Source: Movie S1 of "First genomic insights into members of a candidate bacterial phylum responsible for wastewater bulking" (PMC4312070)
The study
The authors assemble genomes of two uncultured filamentous bacteria of candidate phylum KSB3 from the sludge of an industrial upflow anaerobic sludge blanket (UASB) reactor treating sugar-manufacturing wastewater. They predict the bacteria's metabolism and sensing from the genes, and watch live filaments under the microscope.

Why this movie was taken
To observe KSB3-like filaments of a fresh, unstained sludge aggregate exposed to a glucose gradient. The sample lies between slide and cover glass under anaerobic conditions (reducing agents added) at 37 °C. For gradients, the compound was placed at the edge of the cover glass and diffused in; the direction of the gradient and the time of addition relative to the first frame are not stated. Single panel, transmitted light, no fluorescent marker; the filaments are identified only as "KSB3-like". The printed clock (ms) runs from 16 to 632203, about 10.5 min, roughly 4.5 s per frame on average; playback is 45× real time. Scale bar 100 µm.

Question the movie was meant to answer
What, if anything, do the filaments do over time when the aggregate is exposed to a glucose gradient?

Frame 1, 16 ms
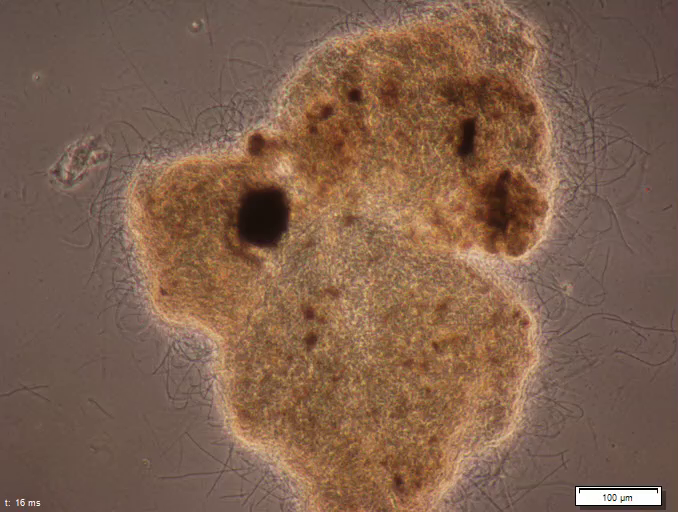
The system is a fragment of anaerobic sludge: a dense microbial community, about half a millimetre across, with flexible filamentous bacteria projecting from its surface. In such reactors, fermenters break sugars down to organic acids and hydrogen, which partner microbes, including methanogens, consume. KSB3 filaments normally live in the outer layer of sludge granules, where they meet incoming sugar first; when they overgrow, the sludge bulks and settles poorly. Their genomes predict strictly anaerobic, carbohydrate-fermenting cells with many sensory and response-regulator genes and gliding motility without flagella. The glucose gradient therefore tests whether filaments sense sugar and respond by moving, on a timescale too short for much growth.

At this moment the filaments form a loose, tangled fringe around most of the aggregate, many curving tens of micrometres into the liquid, and a few lie apart from it. Their bending suggests flexible chains of cells, though septa are not resolved. The interior is too thick to trace individual filaments; its fine texture could be packed filaments or other cells, and the opaque bodies are probably mineral or trapped debris. One frame cannot show motility, and because the time of glucose addition is unstated, this may not be an unstimulated baseline.

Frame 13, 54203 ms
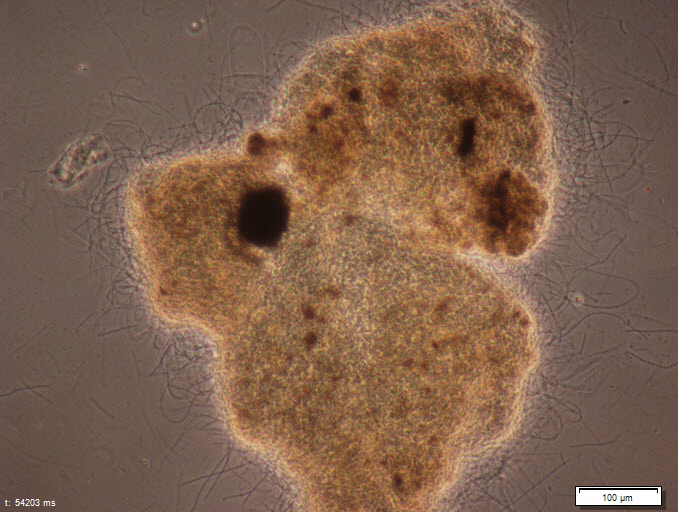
The filaments are moving while the aggregate they project from stays still, and at least one glides along its own length. Outside the notch on one flank, a nearly straight filament slides away from the aggregate behind a neighbouring arched one: its inner tip advances about 50 µm in 18 s, or nearly 3 µm/s. A loop beside it pushes its bend some 40 µm farther into the liquid, as it would if filament were fed into it, while the arched filament between them hardly moves. The arcs around the upper lobe also take new shapes. Displacements of tens of micrometres in under a minute are far too fast for growth.

Flow contributes little to this difference. A particle off the upper lobe drifts at about 1.1 µm/s and a round body outside the notch at 0.4 µm/s, both slower than the sliding tip, and neighbouring filaments behave differently. Some isolated filaments near the lower flank barely move. Gliding, as the genomes predict, therefore fits best; the motor itself is not seen, and most tips are lost in the tangle.

The filaments share no clear direction, so there is no evident attraction to glucose yet.

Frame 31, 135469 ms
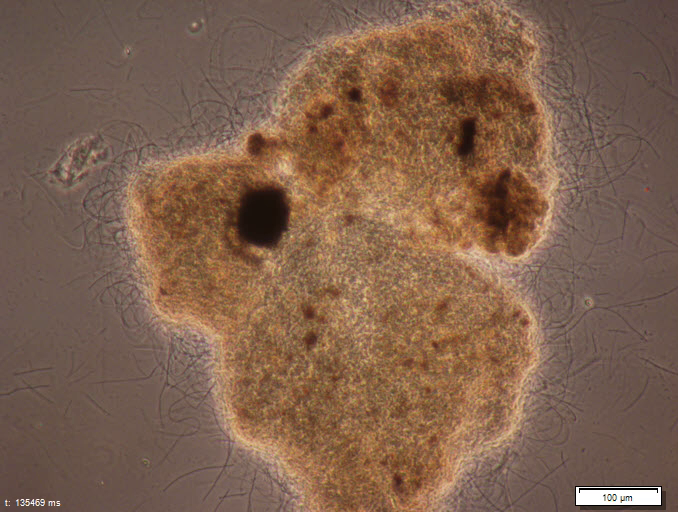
The filaments keep reshaping the fringe without a pause, while the aggregate body stays put. Beside the notch, the wide loop has opened and a nearly straight filament now runs outward there. Next to the upper lobe, long filaments have spread into broad overlapping arcs, and more curled loops stand off the smaller side lobe. Since some filaments straighten or reach out while others curl, this is continual rearrangement, not general retraction or extension.

Flow now looks less sufficient as an explanation. One free particle drifts at about 0.7 µm/s and another at well under half that, both toward the same side, yet filaments on the upstream flank still curve out in several directions instead of trailing downstream. Active gliding, with filaments buckling where they are held or blocked, fits better, though drag probably adds to it.

Movement occurs on opposite flanks, with no one-sided gathering, so a directed response to glucose is still not evident; a change in motility cannot be judged without a baseline.

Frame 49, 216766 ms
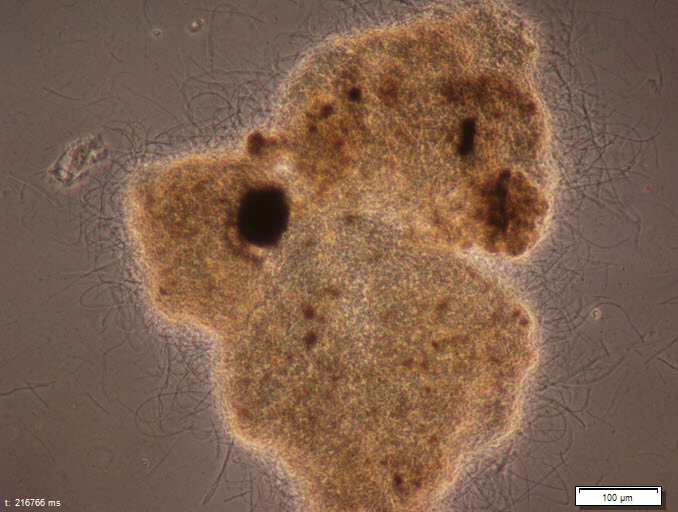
The filaments are still in motion, 3.6 min into the recording, and gliding accounts for the clearest changes. Outside the notch, the outward-running filament leaves by sliding along its own axis: its inner tip moves about 55 µm outward in 72 s, while the arched filament it crosses keeps its shape. In the liquid off the side lobe, another filament slides away from the aggregate at about 0.5 µm/s, opposite to a particle drifting nearby. Passive drag in one current would not carry both in opposite directions.

Off the upper lobe, the tall outer arcs have gone and more filaments lie along the aggregate's edge, although a lower rounded arc persists. A rounded loop forms below the side lobe. Filaments therefore differ in how long they hold a bend, probably according to where they are held or touch neighbours.

The particle off the upper lobe averages about 0.5 µm/s and the round body outside the notch 0.2 µm/s, on diverging paths, so local flow is weak and uneven. The isolated filament beyond the lower flank has hardly moved, probably stuck or inactive.

The fringe is only slightly fuller than at the start and filaments remain on both flanks, so glucose-directed movement is still not shown.

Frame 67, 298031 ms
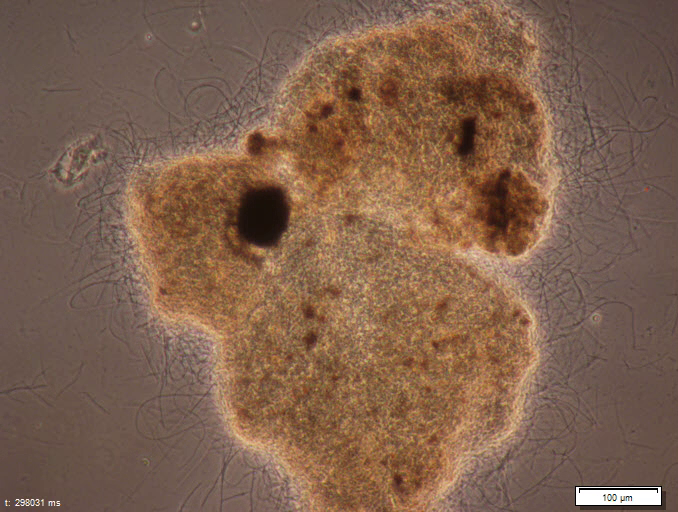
The filaments keep gliding, and the fringe begins to fill: the share of the surrounding liquid crossed by filaments rises by about a tenth in this interval, on every flank. Growth could not add so much in 81 s, so filaments are probably sliding out of the aggregate. Beyond the upper lobe, one filament moves steadily outward along its own axis, its leading tip advancing about 47 µm in 63 s, past a round body that has not moved since the first frame and is probably stuck to the glass.

The drifting particle off the upper lobe now only jitters, with almost no net travel. It lies against the end of a thin curved filament for most of this time and is probably caught on it, so its halt does not show that the liquid has stopped. The round body outside the notch shifts about 6 µm.

Beside the upper lobe, rounded loops stand clear of the edge. Outside the notch, the far-reaching arched filament is still there, its outer part now more sharply bent, while a mesh of filaments thickens nearer the aggregate. The loop below the side lobe keeps its outline and the isolated filament beyond it stays put, perhaps because they are held or inactive.

The fringe gains filaments on opposite flanks, so no directed response to glucose is evident.

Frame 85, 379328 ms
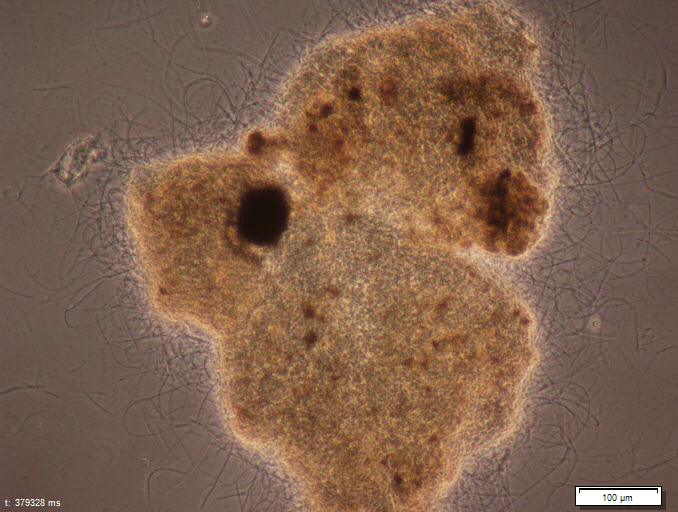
The filaments keep spreading outward on all visible flanks, and the fringe fills by about another tenth. Off the upper lobe, one filament glides away from the aggregate while a particle some 20 µm from it drifts the opposite way at about 0.8 µm/s: the filament's two ends both travel outward, at roughly 0.7 to 1 µm/s. Movement against the local drift is strong evidence that the filament propels itself.

The particle then meets the round body that has stayed put since the first frame, and the two move off together. That body therefore was probably stuck to the glass, or lightly held, and its earlier stillness said nothing about flow.

Several bends persist while the fringe thickens around them. The long curve beside the upper lobe above the notch, the arched filament outside the notch and the rounded loop below the side lobe are all still recognisable, the loop slightly flatter. Filaments thus combine sliding along fixed curves with slow changes of the curves themselves. The isolated filament beyond the lower flank still stays put.

Filaments spread on opposite flanks and not toward one source, so attraction to glucose remains unshown.

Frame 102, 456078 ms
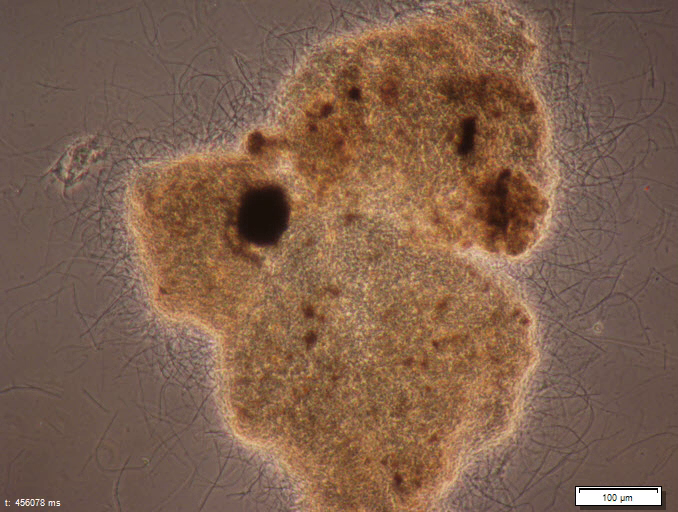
The filaments go on gliding, and the fringe keeps filling, most clearly in the angle between the upper and side lobes. Beside the upper lobe above the notch, a straight filament emerges from the fringe and slides outward at nearly 2 µm/s over the last 18 s. Both its ends move together and its length stays at about 90 µm, so it is travelling along its own axis, neither growing nor unbending.

Below the side lobe, the long-lived loop opens: one arm comes free of the fringe, leaving a hooked filament with a visible tip. Probably that arm slid out of whatever held it. The long curve beside the upper lobe swings outward and then returns, and the arched filament outside the notch keeps its place, so far-reaching filaments are not simply retracting.

Flow remains uneven. The particle and the round body it reached separate and leave the field at about 2 µm/s, but the round body outside the notch shifts only about 6 µm in 77 s while filaments near it rearrange over tens of micrometres.

The isolated filament beyond the lower flank still stays put. Every flank keeps or gains filaments, so glucose-directed migration remains unshown.

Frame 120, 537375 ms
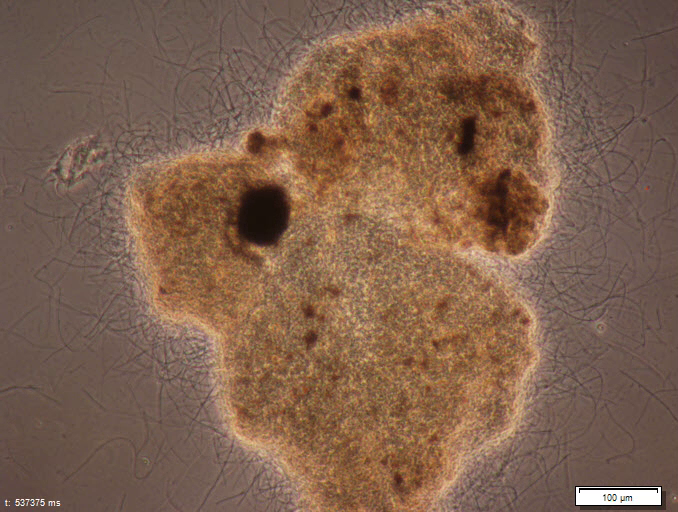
The filaments glide and reverse. Outside the notch, a straight filament about 120 µm long slides out of the fringe along its own axis, covering about 100 µm in 45 s, then turns back just before this frame. Beside the upper lobe, the 90 µm filament glides outward for about 85 µm and then also comes back. The round body next to the first filament moves only a few micrometres, so drag cannot account for this. Reversal is usual in gliding filamentous cyanobacteria (PMC12286601); here it makes each filament probe the liquid and return.

Beyond the lower flank, a hooked filament buckles: a small kink grows over about a minute into a tall arch, making an S. Its inner part appears to run back to the fringe, so it is probably being pushed along against something that holds its other part; gliding cyanobacteria buckle in the same way when their path is blocked (PMC11178357). The neighbouring filament meanwhile slides away, so the S is not two filaments joined. A particle beside it has stayed fixed since the first frame and is probably stuck, so it says nothing about flow.

Above the notch, a round body crosses at about 2.4 µm/s until it meets a filament. The fringe fills further on most flanks, fastest between the upper and side lobes, but without a known gradient direction this does not show migration to glucose.

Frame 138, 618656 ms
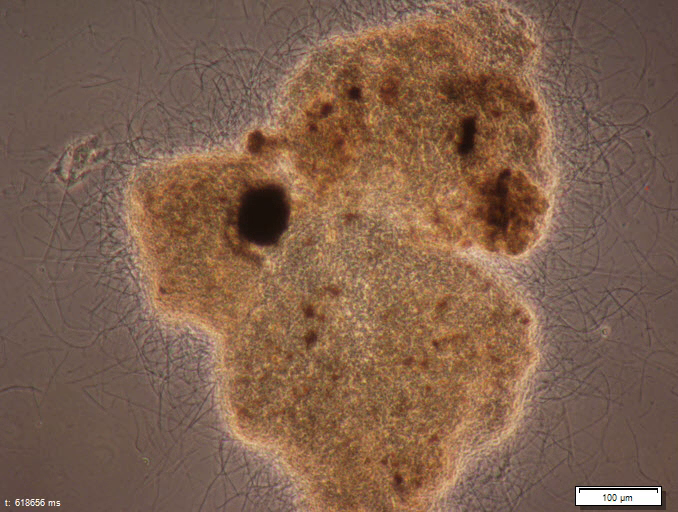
The filaments are still gliding, buckling and reversing, with no sign of slowing. Outside the notch, the straight filament that had just turned back slides toward the aggregate at about 3 µm/s, then within half a minute glides outward again. The round body beside it shifts under 10 µm, so this back-and-forth is the filament's own.

Beyond the lower flank, the S-shaped filament shows what happens to a stored bend. Its arch flattens, then between two frames 4.5 s apart the whole filament flips into one open curve on the other side and swings out of the field. A buckled filament that slips free would release its elastic energy in this way.

The fringe as a whole turns over quickly: within 14 s its pattern has lost about half of its likeness to itself, and within 80 s most of it, while the aggregate's interior hardly changes. Even so, some broad arcs in the angle between the upper and side lobes stay recognisable for most of a minute as the mesh thickens around them. The isolated filament beyond the lower flank remains still.

Every visible flank has a fuller moving fringe than a minute earlier. That fits continual exploration of the liquid, but without a baseline or known gradient direction it shows neither attraction to glucose nor activation by it.

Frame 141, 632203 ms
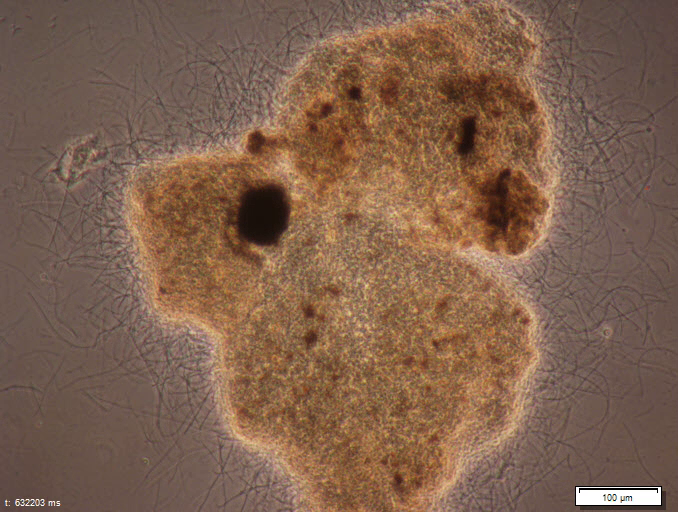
The filaments are still rearranging when the recording ends, at the same pace as before: these 13.5 s change the fringe as much as earlier stretches of that length did, while the aggregate stays put. The change is mostly sliding and small shifts in crossing points. Beside the upper lobe above the notch, an oval loop keeps its shape and the straighter strands that cross beneath it, some of them close enough to look thicker, were already there 13.5 s earlier. In the angle between the upper and side lobes, arcs remain visible within the dense mesh.

A dark particle at the outer edge of the first region shifts only about 5 µm, but it sits on the bend of a curved filament and is probably held there, so it does not measure flow.

The isolated filament beyond the lower flank stays still. Activity continues on opposite flanks without filaments draining from one side to another, so the movie supports persistent, self-powered motility in the presence of glucose, but not a directed or glucose-triggered response.

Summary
The filaments glide, bend and spread from a sludge aggregate that itself barely changes. At 16 ms they form a loose, uneven fringe of long arcs. From the first minute some slide along their own length at about 1 to 3 µm/s. One about 90 µm long keeps its length with both ends moving together at 451 s; another turns back at about 535 s after sliding roughly 100 µm, then glides out again. One slides against a drifting particle at 300 to 360 s. This is self-powered movement; weak, uneven flow only adds to it. Filaments also buckle: a hook beyond the lower flank kinks, grows into an S by 537 s and flips open within 5 s at about 548 s.

The slow net change is that the fringe fills. It stays nearly constant to 135 s, then rises steadily from about 200 s to the end, by about two thirds overall. This is too fast for growth alone, so filaments probably slid out of the aggregate. A focus change is an unlikely main cause, because debris and aggregate texture are as sharp at the end as at the start. Projecting filaments would reach fresh substrate and could favour bulking.

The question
The movie answers partly. The filaments move throughout, and between 135 and 632 s many more come to project from the aggregate. This outward spread is compatible with a delayed response to glucose.

The spread occurs on all visible flanks. It is uneven: coverage about doubles around the side lobe and in the angle beside it, but rises by only about a third to two fifths on the notch flank, which began denser. Because the gradient's direction is unknown, this cannot be read as chemotaxis. Nor is glucose shown to be the trigger: the time of addition is unknown, no glucose-free control is shown, and mounting, warming or release from confinement could also draw filaments out. Species identity is only presumed.

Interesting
1. Gliding filaments reverse. Two straight filaments slide out of the fringe and come back between 440 and 550 s. Reversal would let a filament sample the liquid and return, and biased reversal is one way to climb a gradient. I am confident of the reversals, not of any bias. Tracking many tips with a known gradient direction would test it.

2. Motility is uneven. While neighbours re-bend within seconds, an arched filament outside the notch keeps its general shape from 16 ms to 632 s, and an isolated filament beyond the lower flank stays put. They may be held, dead or another species. I am confident of the contrast, not its cause. Viability staining and KSB3-specific FISH after tracking would help.

3. Filaments probably catch and move particles. A drifting particle stalls against a filament's end at 217 to 280 s, another stops where it meets a filament at about 530 s, and a round body outside the notch ends about 75 µm from its start. Confidence is moderate for the stalls and low for pushing. Inert beads tracked with active and inhibited filaments would separate this from drift.

